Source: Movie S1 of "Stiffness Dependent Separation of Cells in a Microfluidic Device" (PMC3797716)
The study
The authors built a PDMS microchannel whose top wall carries periodic rigid diagonal ridges. The gap under the ridges is smaller than a cell, so cells carried by the flow are squeezed repeatedly. They test whether a cell's path depends on its mechanical stiffness, comparing untreated cells with cells softened by cytochalasin D.

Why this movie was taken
It shows the untreated condition. Suspended human K562 leukaemia cells (mean diameter about 14.4 µm) are flowed through the channel and filmed with a high-speed camera (at least 800 frames per second) on an inverted microscope. The image is greyscale with no fluorescent marker. The diagonal bands are the channel ridges; individual cells and debris are not labelled. The rest of the picture is the camera software window. Its clock, relative to the trigger, runs from -5.325 s to -4.318 s, about 1 s in all; a second counter reads 1.456 to 2.463 s. No scale bar is visible, and the flow direction is not marked.

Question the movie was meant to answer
How do untreated K562 cells move along and across the channel as they pass the ridges?

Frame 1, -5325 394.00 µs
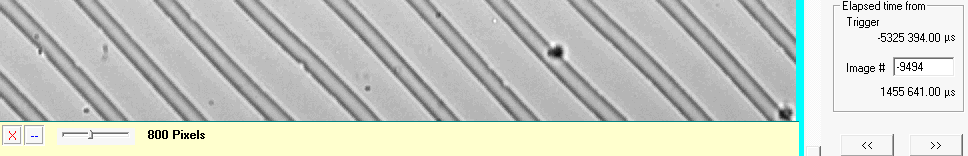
K562 cells are leukaemia cells that grow in suspension, so here they travel as passive, roughly spherical passengers in the flow. Each is wider than the gap under a ridge and can pass only by flattening. From other work, the actin cortex beneath the membrane supplies much of a cell's resistance to such squeezing, with the nucleus and viscous cytoplasm adding to it. Cytochalasin D softens cells by blocking actin filament growth, but these cells are untreated, so their cortex should be intact.

The proposed mechanism is a contest of forces: fluid drag pushes the cell under the ridge, while its elastic resistance pushes back across the slanted edge. A stiffer cell should therefore be deflected further along the ridge, and a softer one should follow the flow more closely. Passage this fast probably leaves little time for the cytoskeleton to remodel, so the path should mainly report existing mechanics.

At the start, the field is sparsely occupied. Two compact dark bodies, one against a ridge border and one near a ridge at the far corner, could be cells, clumps or trapped debris; the smaller specks are equally unidentified. A single frame cannot show which are moving, the flow direction, or whether any cell is being compressed.

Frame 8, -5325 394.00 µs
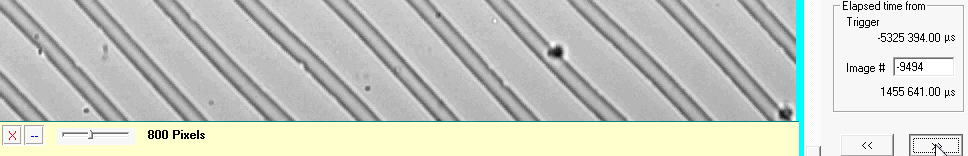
No biological time has passed: the recording's clock and image number are the same in both frames, and only the playback control has been pressed. The cells therefore had no chance to move or deform. The unchanged positions of the two dark bodies do not show that they are stuck to the channel or held at a ridge, and they say nothing about how stiff a cell is. Whether either body is a K562 cell in transit or a trapped clump remains open until the clock advances. A body carried by the flow should then shift relative to the ridges, while an adhered or wedged one should keep its place.

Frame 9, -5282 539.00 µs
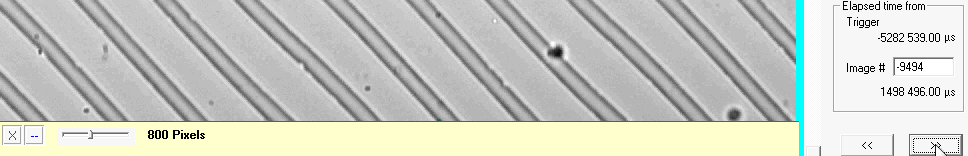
A cell-sized body is now being carried through the channel, and it has apparently passed under a ridge in about 43 ms. The dark body at the far corner was against one border of the last ridge and now lies in the open space beyond the opposite border, if it is the same object. It is probably a K562 cell, and its path suggests that the flow runs from that end toward the other dark body. It moved almost straight along the channel rather than sliding down the ridge, so drag probably overcame the cell's resistance to flattening here. One crossing cannot establish its overall deflection.

Its outline changed from angular to round, as expected if an intact cortex springs back after squeezing, though the ridge edge may have distorted the earlier view. The squeeze itself was not captured.

The other dark body stayed at its ridge while this one travelled, so it is probably adhered or wedged, whether cell or debris.

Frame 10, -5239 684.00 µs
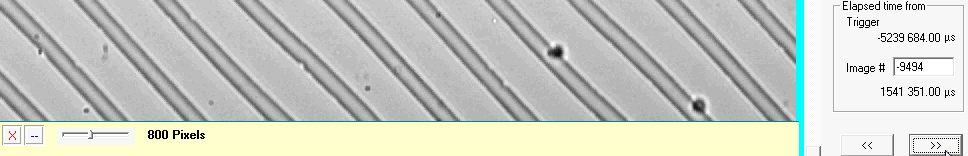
The flow has carried the moving cell across the open space to the next ridge, where it now meets the upstream border and is starting, or about to start, another squeeze. It covered roughly two and a half cell diameters in about 43 ms, in the same direction as before, which strengthens the inferred flow direction and the view that this is one K562 cell in transit. It covered less ground than in the previous interval, which included a ridge, so it may have spent part of this time already waiting at the border.

The cell also shifted sideways by about 0.6 diameter, toward the end of the ridge that lies downstream. A stiff cell pushed back by a slanted ridge should drift this way, but much of the path lay in open space, so fluid circulating between the ridges could equally have moved it.

Its outline looks darker and more angular against the border. Early flattening of the cortex is possible, but the border's own contrast overlaps the cell, so compression remains unproven.

The other dark body still has not moved, which further supports its being adhered or wedged.

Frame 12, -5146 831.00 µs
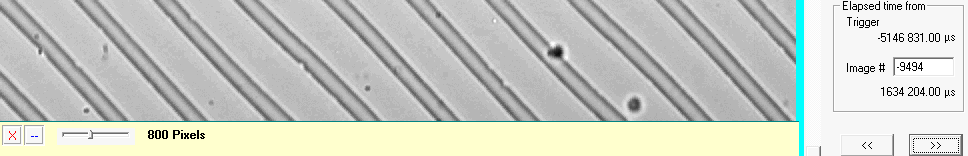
The cell has passed under the second ridge, and it spent much of this time getting in. For about 43 ms it advanced less than half a cell diameter, ending astride the ridge's upstream border. In the next 50 ms it covered roughly four diameters, to the open space beyond. The hold-up fits a cell whose cortex and interior must be flattened before drag can push it into the narrow gap; slower local flow or brief sticking to the wall could contribute.

While held, the cell shifted along the slanted border by no more than a fraction of a diameter, and its crossing was almost straight. Here drag probably overcame the elastic push sideways, so the earlier drift looks more like an effect of the flow than of stiffness.

The cell is now smoothly round, consistent with elastic recovery. Its paler look may reflect a change in height, and flattening under the ridge is still not directly resolved. It is nearing the ridge that holds the other body, which remains stationary.

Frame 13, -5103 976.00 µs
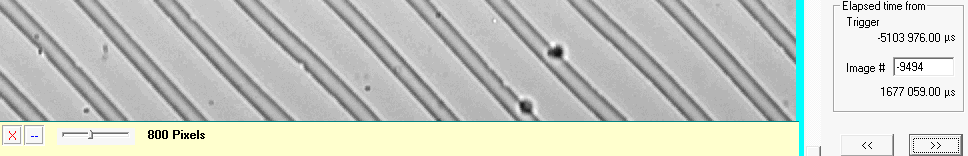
The cell has passed under its third ridge, the one holding the stationary body, and has reached the next ridge. It advanced roughly seven and a half cell diameters in about 43 ms, more than a full ridge spacing, so any delay at the third ridge was much shorter than the hold-up at the second. That weakens my reading of the earlier delay as simply the time this cell needs to flatten. Entry time probably also depends on local gap height, flow speed or brief wall contact; softening by earlier squeezes is possible but untested here.

The path stayed almost straight, with a sideways shift far smaller than the cell, so drag again dominated over any elastic push along the ridge.

At the new upstream border the cell looks darker and more angular, as if starting to be compressed, though the border's contrast again overlaps it.

The other body did not move while the cell crossed the same ridge elsewhere, so something particular to that body or spot, such as adhesion or size, probably holds it.

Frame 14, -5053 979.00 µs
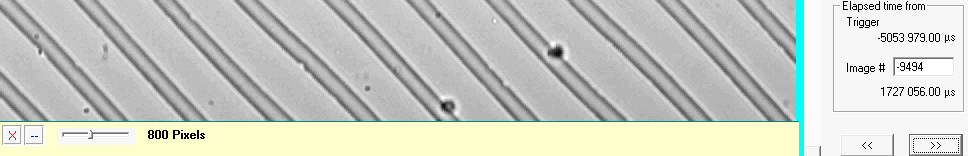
The cell has passed under its fourth ridge and reached the upstream border of the next, so drag has again forced it through the gap. It advanced about five and a half cell diameters, roughly one full ridge spacing, in 50 ms. Any wait to enter was therefore shorter than this, closer to its third crossing than to the long hold-up at the second. The long delay now looks like the exception, probably set by local conditions or brief wall contact as much as by stiffness.

The cell shows no clear sideways shift. An intact cortex should push back when flattened, but here that push did not visibly deflect the cell along the ridge.

The cell was dark and angular before this crossing and is now rounder with a paler centre, as expected if it recovered its shape elastically. A change in height could also alter this contrast, and the squeeze itself was not captured.

The other body remains held at its ridge.

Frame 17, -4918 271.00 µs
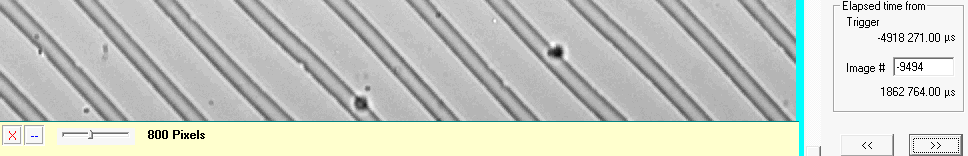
The cell has spent most of this interval working its way into the gap under its fifth ridge, and then crossed quickly. For about 86 ms it crept forward only some two-thirds of a cell diameter, until most of its body lay beneath the upstream part of the ridge: the first view of this cell under a ridge. In the next 50 ms it covered over five diameters, to the upstream border of the sixth. Slow entry and fast release are expected if drag must flatten a resisting cortex and viscous interior before the cell can pass.

This second, longer hold-up corrects my view that the earlier delay was an exception. Because entry time varies without shortening steadily, progressive softening looks less likely; gap height, flow or brief wall contact probably contribute.

While held, the cell changed from dark and angular to a rounder, pale-centred form, without clearly widening as flattening would predict, so a change in height is equally possible. It shifted sideways by only a small fraction of a diameter, so even prolonged ridge contact did not send it far along the slanted edge. The other body remains held.

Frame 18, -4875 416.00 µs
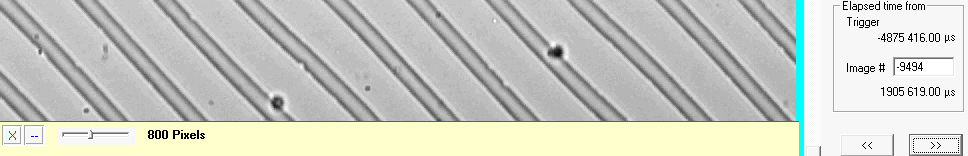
The cell has passed under its sixth ridge without a long hold-up and is just upstream of the seventh. It advanced about five and a half diameters, roughly one ridge spacing, in 43 ms. If it is near the average K562 size, that is close to 2 mm/s, including any brief entry delay.

A quick passage straight after the slow fifth shows that one cell's entry time can change severalfold between neighbouring ridges. Its basic stiffness is unlikely to switch that fast, so local gap height, flow or wall contact probably matter. Alternatively, a cell still partly flattened from the previous squeeze might enter the next gap more easily, but no residual flattening is visible.

The cell was dark and blocky against the border of the sixth ridge and is now rounder with a paler centre, and no wider. The squeeze therefore left no obvious lasting deformation, although the border's contrast may have shaped the earlier view. Its sideways shift is negligible: drag again carried it across rather than along the ridge. The other body remains held.

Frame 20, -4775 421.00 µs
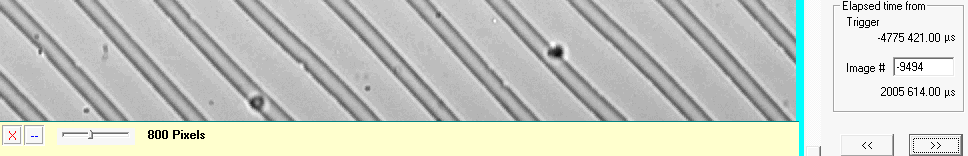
The cell is caught partway through its seventh squeeze, seen under the ridge and already overlapping its downstream border. It took about 100 ms to travel one and a half diameters, far slower than its last crossing.

For the first 50 ms it hardly entered, moving about half a diameter along the upstream border toward the ridge's downstream end. That is the expected path when a resisting cortex and viscous interior push back against drag, so my view that contact never sends this cell along the edge was too strong. In the next 50 ms it crossed most of the ridge on a path tilted toward the ridge's upstream end, cancelling the sideways shift. Fluid turning beneath the ridge, or elastic recoil as it starts to exit, could cause this.

The cell changed from dark and blocky to pale-centred and slightly triangular, suggesting deformation, though the border it overlaps could distort its outline. It barely widened, however, so flattening in height remains inferred. The other body remains held.

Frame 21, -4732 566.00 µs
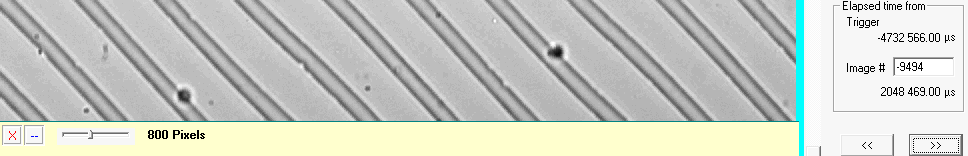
The cell has escaped its seventh squeeze, and drag has carried it across the open space to the upstream border of the eighth ridge. It travelled about five diameters in 43 ms, after managing only one and a half in the previous 100 ms. The hold-up therefore belonged to the ridge passage: once no longer confined, the cell moved rapidly again.

On the way it shifted roughly 0.4 diameter toward the ridges' downstream end, opposite to its sideways movement while leaving the seventh gap. Fluid probably turns one way beneath a ridge and the other way in the open space, which would nearly cancel over a full cycle. An elastic push at the new border could add to the shift, but the path between these moments is not resolved.

The cell has gone from slightly triangular to rounder and darker, consistent with elastic recovery of its cortex and interior within 43 ms. The darkening may instead reflect a change in height as it meets the ridge. The other body remains held.

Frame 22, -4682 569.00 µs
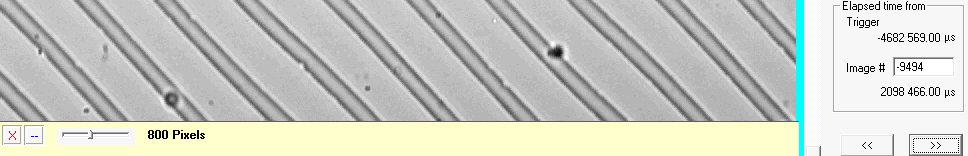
The cell is caught in its eighth squeeze, now mostly through: it has moved from the upstream border of the ridge onto the downstream border. It advanced only about one diameter in 50 ms, against five in the previous 43 ms in open space, so confinement is again what slows it. This is expected if drag must work against a resisting cortex and viscous interior.

Two slow passages in a row, at the seventh and eighth ridges, weaken my suggestion that a cell still partly flattened from one squeeze enters the next more easily. Local gap height or wall contact could still explain the slowing.

The cell also shifted about a quarter diameter toward the ridges' upstream end, as it did leaving the seventh gap, partly undoing its open-space drift. This repeat supports fluid turning beneath the ridges, though elastic recoil remains possible.

It is now rounder and pale-centred but not clearly wider, so flattening is still inferred. The other body remains held.

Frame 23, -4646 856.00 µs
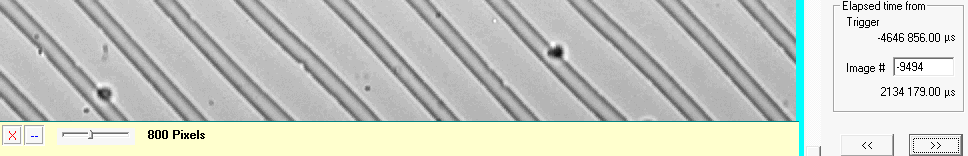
The cell has escaped its eighth squeeze, and drag has carried it across the open space to the upstream border of the ninth ridge. It travelled about four and a half diameters in 36 ms, after only about one in the previous 50 ms. If it is of average K562 size, that is roughly 2 mm/s. The rapid release again places the hold-up at the ridge, where drag must work against the cell's cortex and viscous interior.

The cell also shifted about a third of a diameter toward the ridges' downstream end, as it did after the seventh ridge. This second reversal supports fluid turning one way under the ridges and back between them, though a push from the new border could contribute.

At the border the cell is again dark and angular, with a brighter halo. Because this look keeps returning at upstream borders, it may reflect height or border contrast, so my earlier reading of shape changes as elastic recovery is weaker.

At the edge of view, far upstream, the rim of another body now shows in the open space, probably a second cell arriving with the flow. The original stationary body remains held.

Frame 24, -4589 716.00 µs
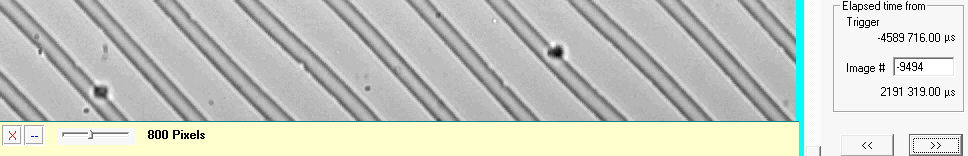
The cell is held at the entrance to its ninth squeeze. It moved only about a third of a diameter in 57 ms, after five diameters in the previous 36 ms, so its average speed has fallen roughly twentyfold. Drag has probably not yet forced its cortex and viscous interior to flatten enough to enter, though wall contact could also hold it.

Most of this small movement ran along the slanted upstream border toward the ridge's downstream end, with little advance into the gap. The cell did the same at the seventh ridge, and this is the path expected when a resisting cell pushes back against drag. My fluid-circulation account is therefore incomplete: the border push may add to the sideways drift, although flow along the ridge could do the same.

The cell remains dark and is now blockier, but the border's contrast prevents reading this as compression. The other body remains held.

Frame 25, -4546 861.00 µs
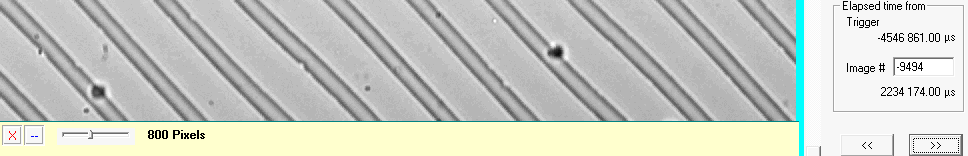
The cell is still caught at the entrance to its ninth squeeze, but drag is now edging it under the ridge. It advanced only about a fifth of a diameter in 43 ms, from the upstream border slightly further onto the ridge. The hold-up has therefore lasted about 100 ms, at least as long as the one at the fifth ridge. A slow creep rather than a complete stop fits a cortex and viscous interior yielding gradually under load, though wall contact or weak local flow could produce the same path.

The slide along the slanted border has stopped: the latest movement runs straight along the channel. As at the seventh ridge, a brief sideways slide has given way to entry, so any elastic push did not keep deflecting this cell.

The cell has changed from blocky to rounder without clearly widening. It may be settling into the gap, but a change in height or less overlap with the border could also explain this.

Far upstream, the rim of another body has appeared at the edge of view, so material is probably still arriving while this cell waits. The original stationary body remains held.

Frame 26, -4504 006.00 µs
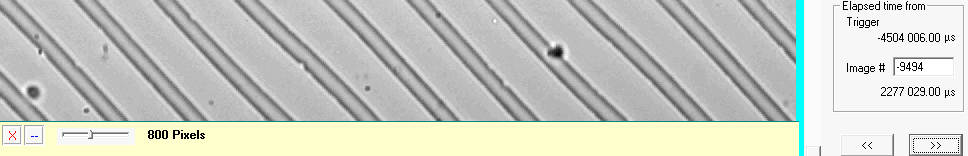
The cell has escaped its ninth squeeze, and drag has carried it across the open space almost to the tenth ridge. After creeping about half a diameter in 100 ms, it covered about four and a half diameters in 43 ms, including the rest of the ridge crossing. Slow entry and quick release again suggest that getting into the gap is the limiting step, as expected if a resisting cortex and viscous interior must yield first; freeing from brief wall contact could look similar.

The cell shows almost no net sideways shift. Because this interval spans both the ridge and the open space, opposing drifts could have cancelled, as a circulating flow predicts, but neither was resolved. The long hold-up clearly did not produce lasting deflection along the ridge.

Now just clear of the border, the cell is smoothly round with an even halo, so it carries no obvious deformation away. That fits elastic recovery, but also border contrast having distorted its earlier outline.

The rim at the edge of view now lies some 13 or 14 diameters further downstream. If it is one body, it was carried about three times as fast as this cell over the same interval, across more than two ridge spacings. The original stationary body remains held.

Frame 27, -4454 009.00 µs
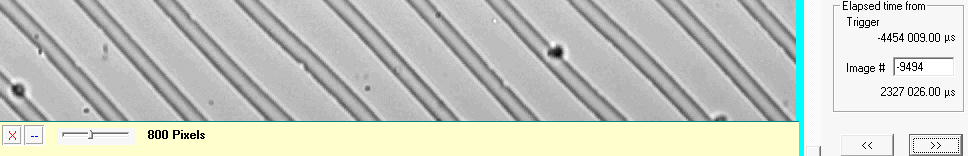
The cell is entering its tenth squeeze, and its resistance to flattening is probably slowing it again. It has gone from open space just upstream of the ridge to straddling the upstream border, advancing only about one diameter in 50 ms after four and a half in the previous 43 ms. At its open-space speed this distance would take about 10 ms, so it probably spent most of the interval held at the entrance. Local flow or brief wall contact could add to the delay.

Its path is nearly straight along the channel, with a sideways shift of only about 0.15 diameter toward the ridges' downstream end, so there is again no strong deflection. The cell has turned from smoothly round to darker and angular exactly as it overlaps the border, so early compression and border contrast remain inseparable.

Two other bodies now show at the edge of view. The faint rim has barely moved and lies about where the fifth ridge's upstream border meets the edge, so this body may be held up at a ridge too. A darker one has appeared just upstream of the second ridge, possibly another cell arriving. The original stationary body remains held.

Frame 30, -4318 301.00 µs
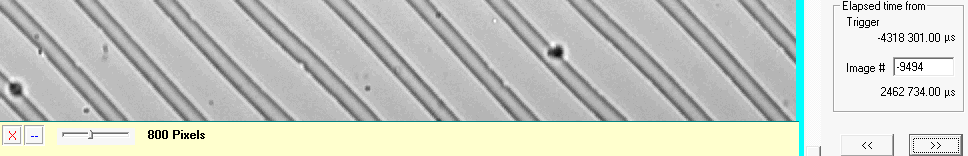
The cell is held at the entrance to its tenth squeeze, and this is its longest recorded hold-up. It crept only about a fifth of a diameter in 136 ms, against about four and a half diameters in 43 ms while crossing to this ridge. The recording ends before it passes. Slow, continued creep fits a resisting cortex and viscous interior yielding gradually under drag, but wall contact, a locally narrow gap or weaker flow could also hold it. Entry times still show no steady shortening, so repeated squeezing has not visibly softened this cell. Untreated K562 cells in the same kind of channel are known to move much more slowly on ridges than between them (PMC5802930).

The creep runs downstream with perhaps a slight slide along the border, too small to separate. Even prolonged contact has not produced sustained deflection here, though one cell without a softened comparison cannot test the stiffness mechanism.

The dark body upstream left its place within 43 ms, and a faint rim showed further downstream at that moment before it too was gone. These bodies were therefore mobile, so the flow probably had not stopped while this cell was held; whether they were cells remains unknown. The original stationary body stayed held throughout.

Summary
K562 cells are carried by fluid drag, and a cell wider than the gap can pass a ridge only by flattening. An intact actin cortex, the nucleus and viscous cytoplasm should resist this. One probable K562 cell crossed nine ridges between -5.325 and about -4.504 s, then was held at the tenth until the recording ended at -4.318 s. It travelled roughly 53 diameters, averaging about 0.75 mm/s if of mean size.

Its motion alternated between slow entry and fast release. It crossed the third, fourth and sixth ridges without a long delay, but was slowed for roughly 40–50 ms at the second and eighth, about 90–100 ms at the fifth, seventh and ninth, and at least 136 ms at the tenth. After slow passages it covered about four to five diameters in 36–50 ms. It looked round in open space and often angular at upstream borders, where border contrast overlaps it, so flattening and elastic recovery remain inferred. One body stayed held throughout, while others passed along the edge of view late in the recording.

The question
The movie answers partly. This cell moved stop-and-go along the channel and almost straight across the ridges. From -5.325 to -4.318 s it shifted sideways only about 1.7 diameters, toward the ridges' downstream ends: roughly 3% of its forward travel. More than a third of that came in one step, in the open space before the second ridge (-5.239 s). Small shifts in both directions elsewhere mostly cancelled.

The frames at -4.968 and -4.775 s show it under the fifth and seventh ridges; those at -4.589 and -4.318 s show hold-ups at the ninth and tenth. In related work, untreated K562 cells are much slower on ridges than between them, while softened cells keep similar speeds (PMC5802930), and stiffer cells are pushed along the ridges while softer ones follow circulating flow the other way (PMC5435733). The drift here has the stiff-cell sign. In the companion movie, a cytochalasin-softened cell drifted about half a diameter the opposite way over nine ridges, taking about 3 ms per ridge against about 110 ms here. A gap that large may partly reflect different flow, and one cell per condition cannot show that stiffness sets the path.

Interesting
1. Slow passages became more frequent. The cell slowed at every ridge from the seventh on, yet still moved fast between ridges, and other bodies kept moving nearby. This argues against progressive softening or a stopped flow, though a modest fall in flow is not excluded; narrower gaps, growing wall contact or cell stiffening could explain it. Elsewhere stiff K562 cells sped up slightly over consecutive ridges (PMC5802930), the opposite trend. I am confident of the timing, but not of the cause. Timing many cells at the same ridges, with gap heights measured, would separate ridge effects from cell effects.

2. The cell's sideways drift reversed around the seventh and eighth ridges: toward the upstream ends while crossing, then back in open space. The softened cell zigzags the same way at its ridges, so fluid circulation, which diagonal ridges are known to create (PMC5727182), probably causes much of it; confidence is moderate. Tracer beads, and soft and stiff particles of cell size, would separate flow from elastic push.

3. One body never moved while the cell crossed the same ridge elsewhere. It could be an adhered or unusually large or stiff cell, a clump or debris; its identity is unknown. Viability and nuclear dyes, non-stick coatings and brief flow reversal would help distinguish these.

